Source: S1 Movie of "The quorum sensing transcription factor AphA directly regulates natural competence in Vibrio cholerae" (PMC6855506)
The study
The authors map where the transcription factor AphA binds in the genome and test whether it affects genes needed for DNA uptake, including genes for the type IV DNA-uptake pilus.

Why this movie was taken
It is one of a pair comparing cells that constitutively make one of two tagged AphA versions from a plasmid. This one has AphA with an N-terminal 3xFLAG tag, which cannot bind DNA and serves as the control. The strain is Ptac-tfoX (competence activator TfoX induced with IPTG), ΔluxO (locked in a high-cell-density state), comEA-mCherry. The major pilin PilA carries a cysteine substitution (S67C) so that it can be labelled in live cells with the green dye AF488-maleimide; only green is shown. Cells were washed and placed under a gel pad. Single panel, widefield time-lapse, one frame every 2 s for 2 min. The white bar at top right is probably 1 µm, as in the related figure.

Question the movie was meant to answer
What pilus activity, if any, do these control cells show during the 2 min of imaging?

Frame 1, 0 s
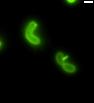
These *Vibrio cholerae* cells carry the machine that begins natural transformation, the type IV competence pilus. In work on this and related systems, PilA pilins wait in the inner membrane, the motor PilB polymerises them into a fibre that exits through the outer-membrane PilQ pore, and PilT drives retraction, returning pilins to the membrane and pulling bound DNA to the surface, where periplasmic ComEA helps draw it in. Induced TfoX should switch on *pilA* by itself, because that induction does not depend on quorum sensing, whereas full *comEA* expression also needs HapR (PMC6237807), which the high-density state set by ΔluxO should supply. The plasmid AphA here cannot bind DNA, so the movie asks whether pili still work when AphA is present but unable to act on promoters.

The cells have already made PilA and assembled at least one pilus: a straight fibre roughly 0.7 µm long, if the bar is 1 µm, projects from the side of one cell in a touching pair, probably a dividing cell. Labelled PilA also outlines the cell bodies, consistent with a membrane pool, probably including pilins labelled outside and then retracted. The curved cell has a bright spot near one pole, which could be a very short pilus or a cluster of pilin. A single frame cannot show whether either is extending, retracting or static.

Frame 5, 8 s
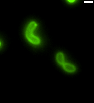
The upper cell of the pair retracts its pilus and takes the pilins back: the fibre present at 0 s is only a spot at its base by 2 s, and that spot is gone by 4 s. Losing most of about 0.7 µm means roughly 0.2 µm/s, probably PilT pulling pilins back into the inner membrane. As the fibre disappears, the rest of the cell's PilA outline brightens by about 15% relative to its neighbour between 0 and 6 s, when bleaching should only dim it. This gain fits pilins returning from the fibre and spreading around the cell, and it argues against breakage, which would lose them.

At 4 s the same cell shows a small protruding PilA spot on its opposite flank, absent at 2 s and 6 s. This is probably a second, short pilus that extended and retracted within 4 s, though one frame cannot prove it. The outline reaches its full brightness only once this spot has gone, as expected if both fibres draw on one pool. If so, the cell uses more than one assembly site.

The curved cell's spot stays put throughout, which favours a pilin cluster or a stalled stub over an actively cycling pilus.

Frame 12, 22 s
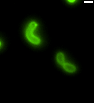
The cells are pausing between bouts of pilus activity: neither the pair that retracted its fibre nor the curved cell shows a new pilus in any frame from 8 to 22 s. Labelled PilA still outlines every cell, so dye loss is unlikely to be hiding fibres, and a shortage of pilin is an unlikely reason for the pause. More probably, starting a fibre is the rare step. In work on this same pilus, a complex of minor pilins primes assembly, and making more minor pilins, or less PilA, makes pili appear more often (PMC13249403). A pilus shorter than about 0.15 µm, one out of focus, or one that came and went within 2 s could still be missed.

The curved cell's spot remains fixed near its pole, with only frame-to-frame flicker in how far it seems to stick out. Free pilins should disperse in the membrane within seconds, so this PilA is probably held in place, perhaps as a stalled stub or an aggregate.

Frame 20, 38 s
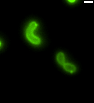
The lower cell of the pair ends the pause by running a pilus through growth and most of a retraction, so both cells of the pair have working machines. Labelled PilA gathers as a spot on its outer flank by 30 s, protrudes by 32 s, and is a fibre reaching roughly 0.3 µm beyond the cell edge at 36 s. By 38 s it has shrunk to a spot at the same base. The tip advances at about 0.04 µm/s and draws back at 0.1 µm/s or more, as expected if PilB adds pilins and PilT then takes over at the same machine.

The fibre is built from already labelled pilins in the membrane, and the movie shows the cost: the rest of this cell's outline dims by about 9% by 36 s, even far from the pilus, while the neighbour does not dim. About half of that is regained by 38 s. One short pilus therefore uses a noticeable share of the labelled pool, drawn from around the whole cell within seconds, and the return of signal supports retraction over breakage. What triggers the switch is unseen; no DNA or surface contact is visible. The curved cell's spot again does not extend, further supporting a stalled stub or cluster.

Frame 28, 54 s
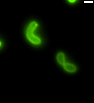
The lower cell completes its retraction and then, like its neighbour, goes quiet. The PilA spot left at the pilus base at 38 s is gone by 40 s, so the whole cycle, from first spot to smooth outline, took about 10 s. The outline that dimmed while the fibre was out is back to its earlier brightness by 40 s, so the pilins have been pulled back and have spread away from the machine, probably by diffusion in the inner membrane. Neither cell of the pair shows a new fibre in any frame from 40 to 54 s, although the restored pool is available. This again suggests that starting a pilus, rather than extending or retracting it, limits activity, though a pilus lasting under 2 s could be missed.

The contrast with the curved cell is informative: PilA at a finished machine disperses within about 2 s, whereas the curved cell's spot persists at the same place. It is therefore unlikely to be an ordinary remnant of retraction, leaving a stalled stub or a trapped pilin cluster as likelier explanations.

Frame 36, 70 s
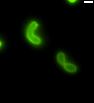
All the cells stay in the resting state, with no new pilus in any frame from 54 to 70 s. The lower cell of the pair has now been quiet for about 30 s, three times the length of its own 10 s cycle, and the upper cell for over a minute. Only a pilus that came and went within 2 s, or one too short or out of focus, would have escaped. PilA still outlines both cells evenly, so pilin supply is probably not what holds them back. The long gaps again point to rare initiation, which is probably a chance event in each cell.

The curved cell keeps its PilA spot anchored near the pole. The spot varies slightly in how far it seems to stick out, but no more than earlier, and no fibre emerges. It could be a stub at a stalled machine, but the movie still cannot separate that from a trapped pilin cluster.

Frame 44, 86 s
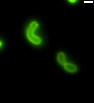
The cells remain at rest: neither member of the pair shows a new pilus in any frame from 70 to 86 s. The lower cell has now been quiet for about 46 s and the upper for about 80 s, while labelled PilA still outlines both. Rare, chance initiation remains the simplest explanation. In work on this pilus, most competent cells show two or fewer active pili in 2 min (PMC13249403), so silences longer than a minute are expected. All the activity seen so far fell within the first 40 s, so the cells could also be slowing down, for example if illumination or confinement under the pad lowers the ATP available to PilB, but two clear pili and one probable short one are too few to show it.

The curved cell's PilA spot stays anchored near the pole and still has not grown into a fibre, whereas the lower cell needed only about 6 s to go from spot to fibre. The spot is therefore not an assembly site in ordinary extension.

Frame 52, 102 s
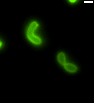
The cells stay at rest: neither member of the pair shows a new pilus in any frame from 86 to 102 s. The lower cell has now been quiet for about 62 s and the upper for about 96 s. This silence does not by itself point to a slowdown, because competent cells usually make two or fewer pili in 2 min (PMC13249403) and this pair has already made two or three. Labelled PilA still outlines both cells, so the pilin pool remains and the block probably lies in starting assembly, not in supply.

The curved cell keeps its PilA spot at the same place near the pole, though on average the spot now stands out a little less from the outline than in the first 80 s. A few pilins may be leaving it, but slight bleaching or a focus change could do the same. After more than 100 s without extending or fully dispersing, this PilA is clearly held in place, but whether by a stalled machine or in an aggregate remains open.

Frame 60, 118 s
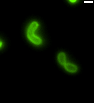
The cells end the movie at rest: neither member of the pair shows a new pilus in any frame from 102 to 118 s, leaving the lower cell quiet for about 78 s and the upper for about 112 s. Both keep an even outline of labelled PilA, so pilin is still available. The curved cell's PilA spot is still anchored near its pole, slightly weaker than at the start.

Over the 2 min, these control cells showed working pilus activity: one retraction, one full cycle of growth and retraction, and one probable short pilus, all within the first 40 s. A few events per cell at most is usual for this pilus (PMC13249403), so the activity looks ordinary, not impaired. In both clear events the cell outline changed in the opposite sense to the fibre, showing pilins being exchanged with the membrane pool. AphA that cannot bind DNA therefore still allows PilA production, fibre assembly and retraction. What DNA-binding AphA does cannot be read from these cells. The late silence could be chance or a slowdown under the pad, and DNA uptake itself was not tested here.

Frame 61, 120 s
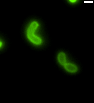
The cells stay at rest in this last 2 s step. Neither member of the pair extends a pilus, and labelled PilA still outlines both, so the pool of pilin remains while assembly does not start.

The curved cell's PilA spot stands out less from its outline than at 118 s, but a small pointed bump remains at the same place near the pole. The change is within the spot's earlier flicker, and a slight focus shift could account for it, so it is not evidence that a stub has retracted. A real loss would need to persist in later frames, as it did when the lower cell's spot vanished after retraction, and the movie ends here. The overall reading stands: the machinery works in these control cells, but pili are started only rarely during the 2 min.

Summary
In related systems, PilB builds type IV pili from PilA pilins in the inner membrane, and PilT retracts them, returning pilins to the membrane. Labelled PilA outlines these cells, and the movie shows this pool being used and refilled. At 0 s the upper cell of the touching pair has a pilus about 0.7 µm long (if the bar is 1 µm). It is a basal spot by 2 s and gone by 4 s, when a possible second, short pilus appears on the opposite flank for one frame. By 6 s that cell's outline is about 15% brighter relative to its neighbour. After a pause, the lower cell gathers PilA at one site (30 s), extends a fibre reaching about 0.3 µm beyond its edge (36 s), shortens it to a spot (38 s) and loses it by 40 s. Its outline dims by about 9% while the fibre is out and recovers by 40 s. Neither cell shows another pilus in any frame up to 120 s, although their PilA outlines persist. The curved cell keeps a PilA spot near one pole that never becomes a long fibre. Starting a pilus, not pilin supply, is probably the limiting step.

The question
These control cells extend and retract pili. The movie shows one retraction (0–4 s), one full cycle (30–40 s) and one probable short pilus (4 s), all in the touching pair. The full cycle, with pilins leaving and rejoining the outline, is the strongest evidence that the machine works. Most competent cells show two or fewer active pili in 2 min in other work (PMC13249403), so this low count is ordinary. The movie clearly answers whether pili are active, but only partly how active: three cells are in full view, and pili that were very short, out of focus or shorter-lived than 2 s could be missed. AphA unable to bind DNA is thus compatible with working pili. In the paired movie, cells with C-terminally tagged AphA also extend and retract pili, about three in 2 min, so one field of each shows no clear difference; many more cells are needed. DNA uptake was not tested.

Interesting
1. A single short pilus measurably drains the labelled PilA outline of the whole cell, and retraction refills it within seconds. I am fairly confident, because both clear pili show it, the neighbouring cell does not, and cells in the paired movie do the same. Pilins therefore probably exchange quickly around the cell. Photobleaching one end of the cell during extension would test this.

2. The curved cell has more PilA signal than the pair but makes no clear pilus, and holds a spot near its pole throughout, slightly weaker after about 80 s. In this species less PilA relative to minor pilins makes pili more frequent (PMC13249403), so high PilA could even hinder starting, although thickness, focus and uneven labelling also affect brightness. Confidence is low. The spot may be a stalled stub or an aggregate; scoring pilus starts against PilA signal, and imaging the spot with tagged PilQ or PilB and in a *pilB* mutant, would help.

3. All clear activity falls in the first 40 s here and in the first 64 s in the paired movie. This could be chance, or a slowdown caused by light or confinement. Confidence in a slowdown is low. Delaying imaging, varying the light dose and measuring ATP in many cells would separate these.

